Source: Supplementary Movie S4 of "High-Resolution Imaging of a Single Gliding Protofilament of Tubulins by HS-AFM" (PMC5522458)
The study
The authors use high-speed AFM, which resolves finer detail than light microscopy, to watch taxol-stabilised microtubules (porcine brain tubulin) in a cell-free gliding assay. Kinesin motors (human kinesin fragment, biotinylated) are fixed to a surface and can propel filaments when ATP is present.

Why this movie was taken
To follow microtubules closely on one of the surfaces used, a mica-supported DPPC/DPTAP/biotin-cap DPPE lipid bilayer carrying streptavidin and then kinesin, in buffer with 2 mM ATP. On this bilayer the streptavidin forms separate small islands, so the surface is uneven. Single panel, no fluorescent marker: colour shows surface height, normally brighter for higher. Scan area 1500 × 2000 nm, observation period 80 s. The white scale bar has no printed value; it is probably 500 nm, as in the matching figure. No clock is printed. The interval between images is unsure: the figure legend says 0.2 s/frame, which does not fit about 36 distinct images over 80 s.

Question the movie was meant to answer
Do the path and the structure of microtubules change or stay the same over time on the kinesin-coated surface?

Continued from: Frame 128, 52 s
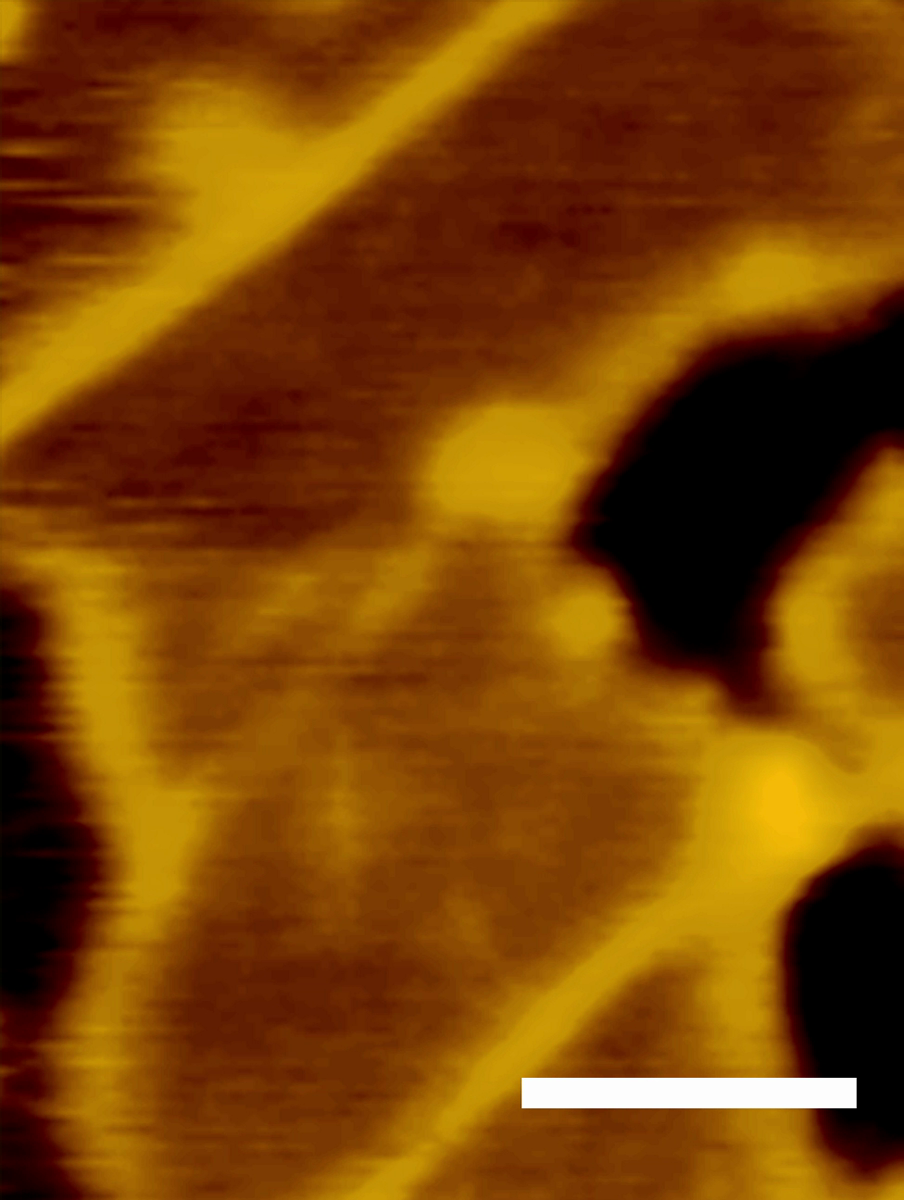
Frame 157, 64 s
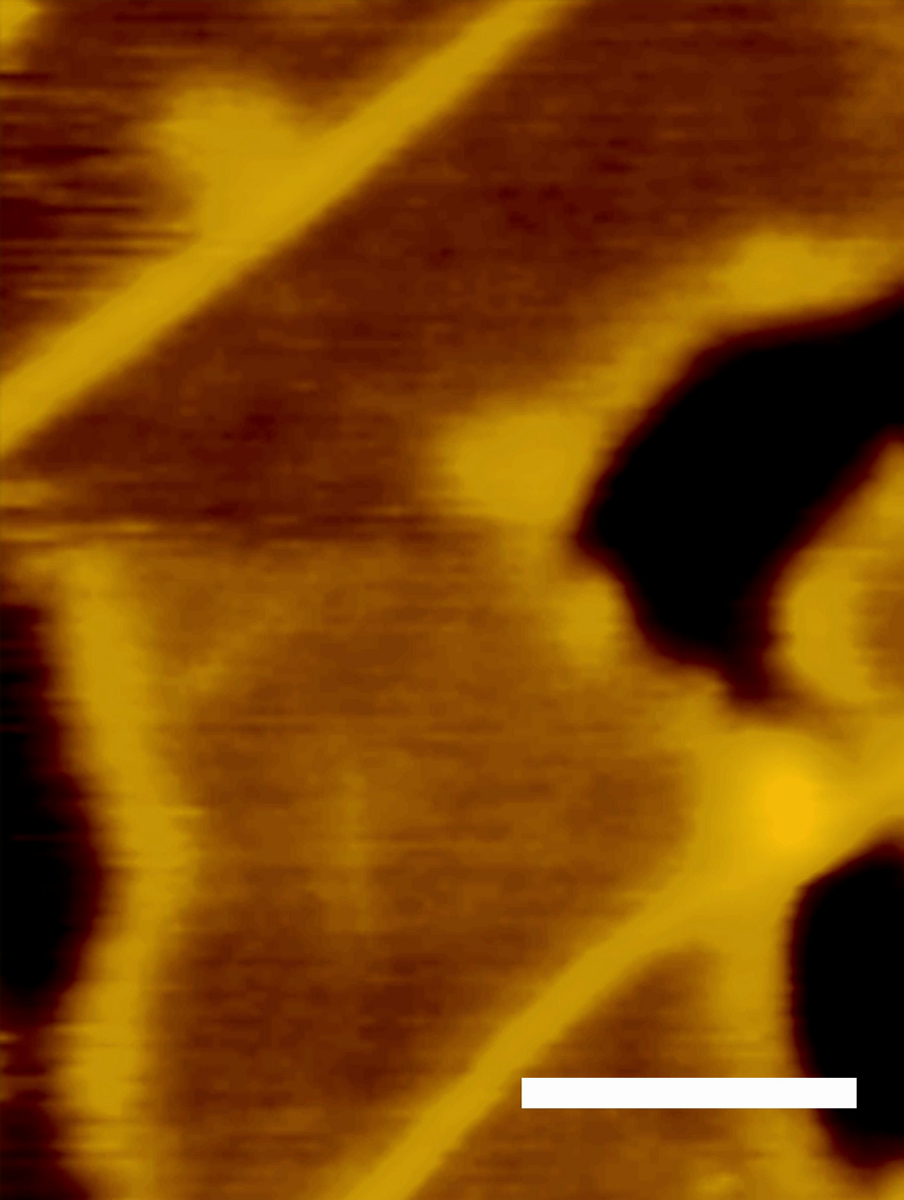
After the incoming microtubule leaves, two low strands remain on the kinesin surface, and they fare differently. One lies between the raised patch and the left-hand band, along the steeper line the shaft last took; it sharpens, then disappears within about one scan. It is probably a strand of protofilaments or residual tubulin too weakly held to stay, though a row of disturbed surface protein could look similar.

The other is the strand that the front left behind when it changed heading. It holds its line and much of its height through every scan here, about 30 s by the printed clock, so it is firmly bound and not being transported. That suits a short piece of protofilament sheet stuck to idle kinesins or bare surface, although its composition cannot be read from height alone.

The bulge at the band outlasts the steeper strand by about a scan, then vanishes without moving along the margin. That favours a stuck remnant that came loose over a filament sliding along the band. The raised patch changes from rounded to tapered once the shaft is gone, so it probably lost or rearranged some protein. The first and diagonal filaments remain unbroken; without visible ends in this field, they could be parked or sliding along their own axes.

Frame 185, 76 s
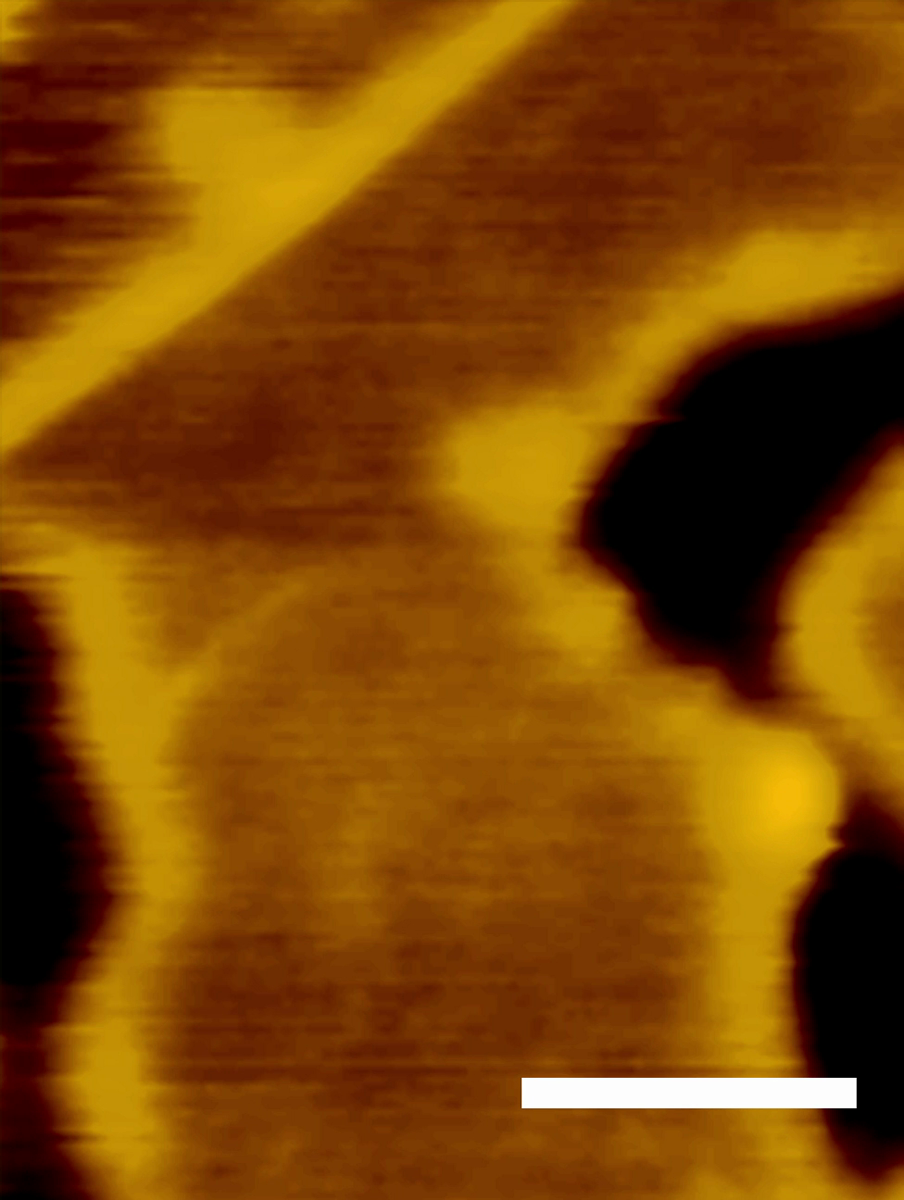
Kinesin carries the diagonal microtubule out past the knob, rear end last. Its lower stretch first shortens to a low, tapered tail, then the whole ridge below the knob vanishes by the next scan. The band beyond the knob survives about one scan longer before it goes too, and the wider movie shows the filament's far stretch clearing in the same order. That sequence matches how this filament arrived, so continued plus-end-directed transport fits better than depolymerisation, which taxol should suppress, or peeling. Clearing about 600 nm from tail to knob in one 5 s scan means roughly 120 nm/s or more, faster than the incoming microtubule ever moved.

No residual thread stays along the path, so any guidance now would have to come from motors or surface relief. The knob keeps its height without the filament, making aggregated protein likelier than stacked filaments. With the band gone, low ground beside the knob shows that the filament had bridged it, as its stiffness allows.

The first microtubule remains unbroken on its path. The thin strand left by the departed microtubule still lies beside the left-hand band, on the same line and little changed, so it is neither gliding nor quickly falling apart.

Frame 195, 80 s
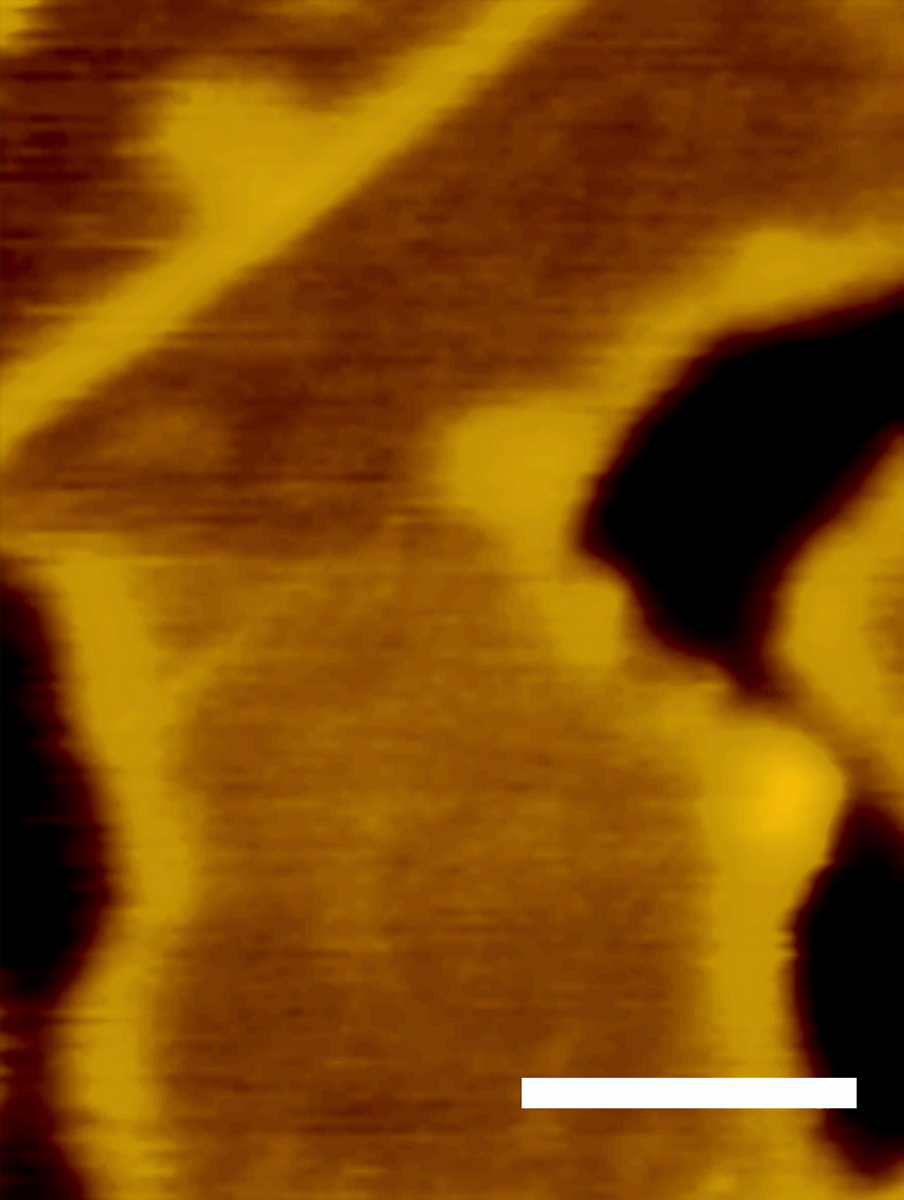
No further filament enters or leaves, and the first microtubule is the only full-height one left. It stays continuous on the same path, beside a shoulder of probable surface protein that holds its place and so gives no sign of cargo being carried along. Without a visible end, the filament could still be gliding lengthwise. The printed clock gives about 150 s for all these scans, so doing so at the 45–65 nm/s of its neighbour would take a filament of 7 µm or more; idle or strongly bound kinesins may be holding it instead.

The thin strand beside the left-hand band is still there, on the line where the incoming microtubule's front first thinned. It has outlasted its parent by about 70 s, which makes a bound piece of protofilament sheet more likely than passing noise. A low, diffuse patch beside the first microtubule in the last scan is too brief to interpret.

Overall, filaments mostly kept their lines and stayed whole. The exception is the incoming microtubule, which bent, apparently shed a strand from its front and left on a new heading.

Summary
Surface-bound kinesins hydrolyse ATP to step toward microtubule plus ends, pushing filaments presumably minus end first; taxol suppresses disassembly. The study's wider movie holds these same scans with a clock of 5 s per scan, about 150 s in all, so rates are per scan and the movie times below are only labels. A microtubule entered by 5 s at 45–55 nm/s, slowed to about 5 nm/s near the middle filament by 13 s and bowed by 21 s. The middle filament meanwhile glided across the deep gap and left rear end last before the image held from 26 to 46 s. The incoming shaft then straightened and its front thinned into a low strand. By 52 s it had taken a steeper heading, left that strand behind and moved on at about 65 nm/s with its length near 1 µm, before vanishing by gliding or detachment. The diagonal ridge thinned by 13 s, refilled by 21 s and cleared rear end last by 76 s at 120 nm/s or more. The first microtubule kept its path throughout, idle or sliding along its axis.

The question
Both stay the same for most filaments and change for one. The first microtubule holds one line from 0 to 80 s, the middle one crosses the gap without turning, and the diagonal track is the same at 0, 33 and 64 s, though probably used by different filaments. The incoming microtubule changes path: it veers at 13 s, bends by 21 s and takes a steeper heading just after the hold. Its structure appears to change at the same place: the thin front seen at 26 s becomes a fork by about 48 s, with the shaft on one branch and a low strand on the other, and that strand remains to 80 s. This is probably protofilaments splitting from the leading end, but height alone does not identify the strand as tubulin, and tip broadening hides any matching loss from the shaft.

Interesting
1. The front split and changed heading together. Protofilaments held by other motors may have stayed while the tube was pushed past, as kinesin can unzip frayed ends (PMC5175155). Fairly sure of the fork, moderately sure of its cause. Test: vary motor density and measure strand height and how often turns follow splitting, with ATP or a non-hydrolysable analogue.

2. The incoming microtubule slowed about tenfold and bowed beside the middle filament, and its bow shrank in the scan when that filament left. Motors may have been pushing it against an obstacle, or its frayed tip may have steered it. Moderately sure of contact. Test: repeat encounters at lower tip force and different motor densities, measuring curvature.

3. Filaments bridge deep gaps, and a second one apparently reused the diagonal track. Aligned motors, surface relief or residual protofilaments could guide it. Moderately sure of reuse, unsure of guidance. Test: polarity-marked microtubules, and repeat passages on a uniform streptavidin surface.

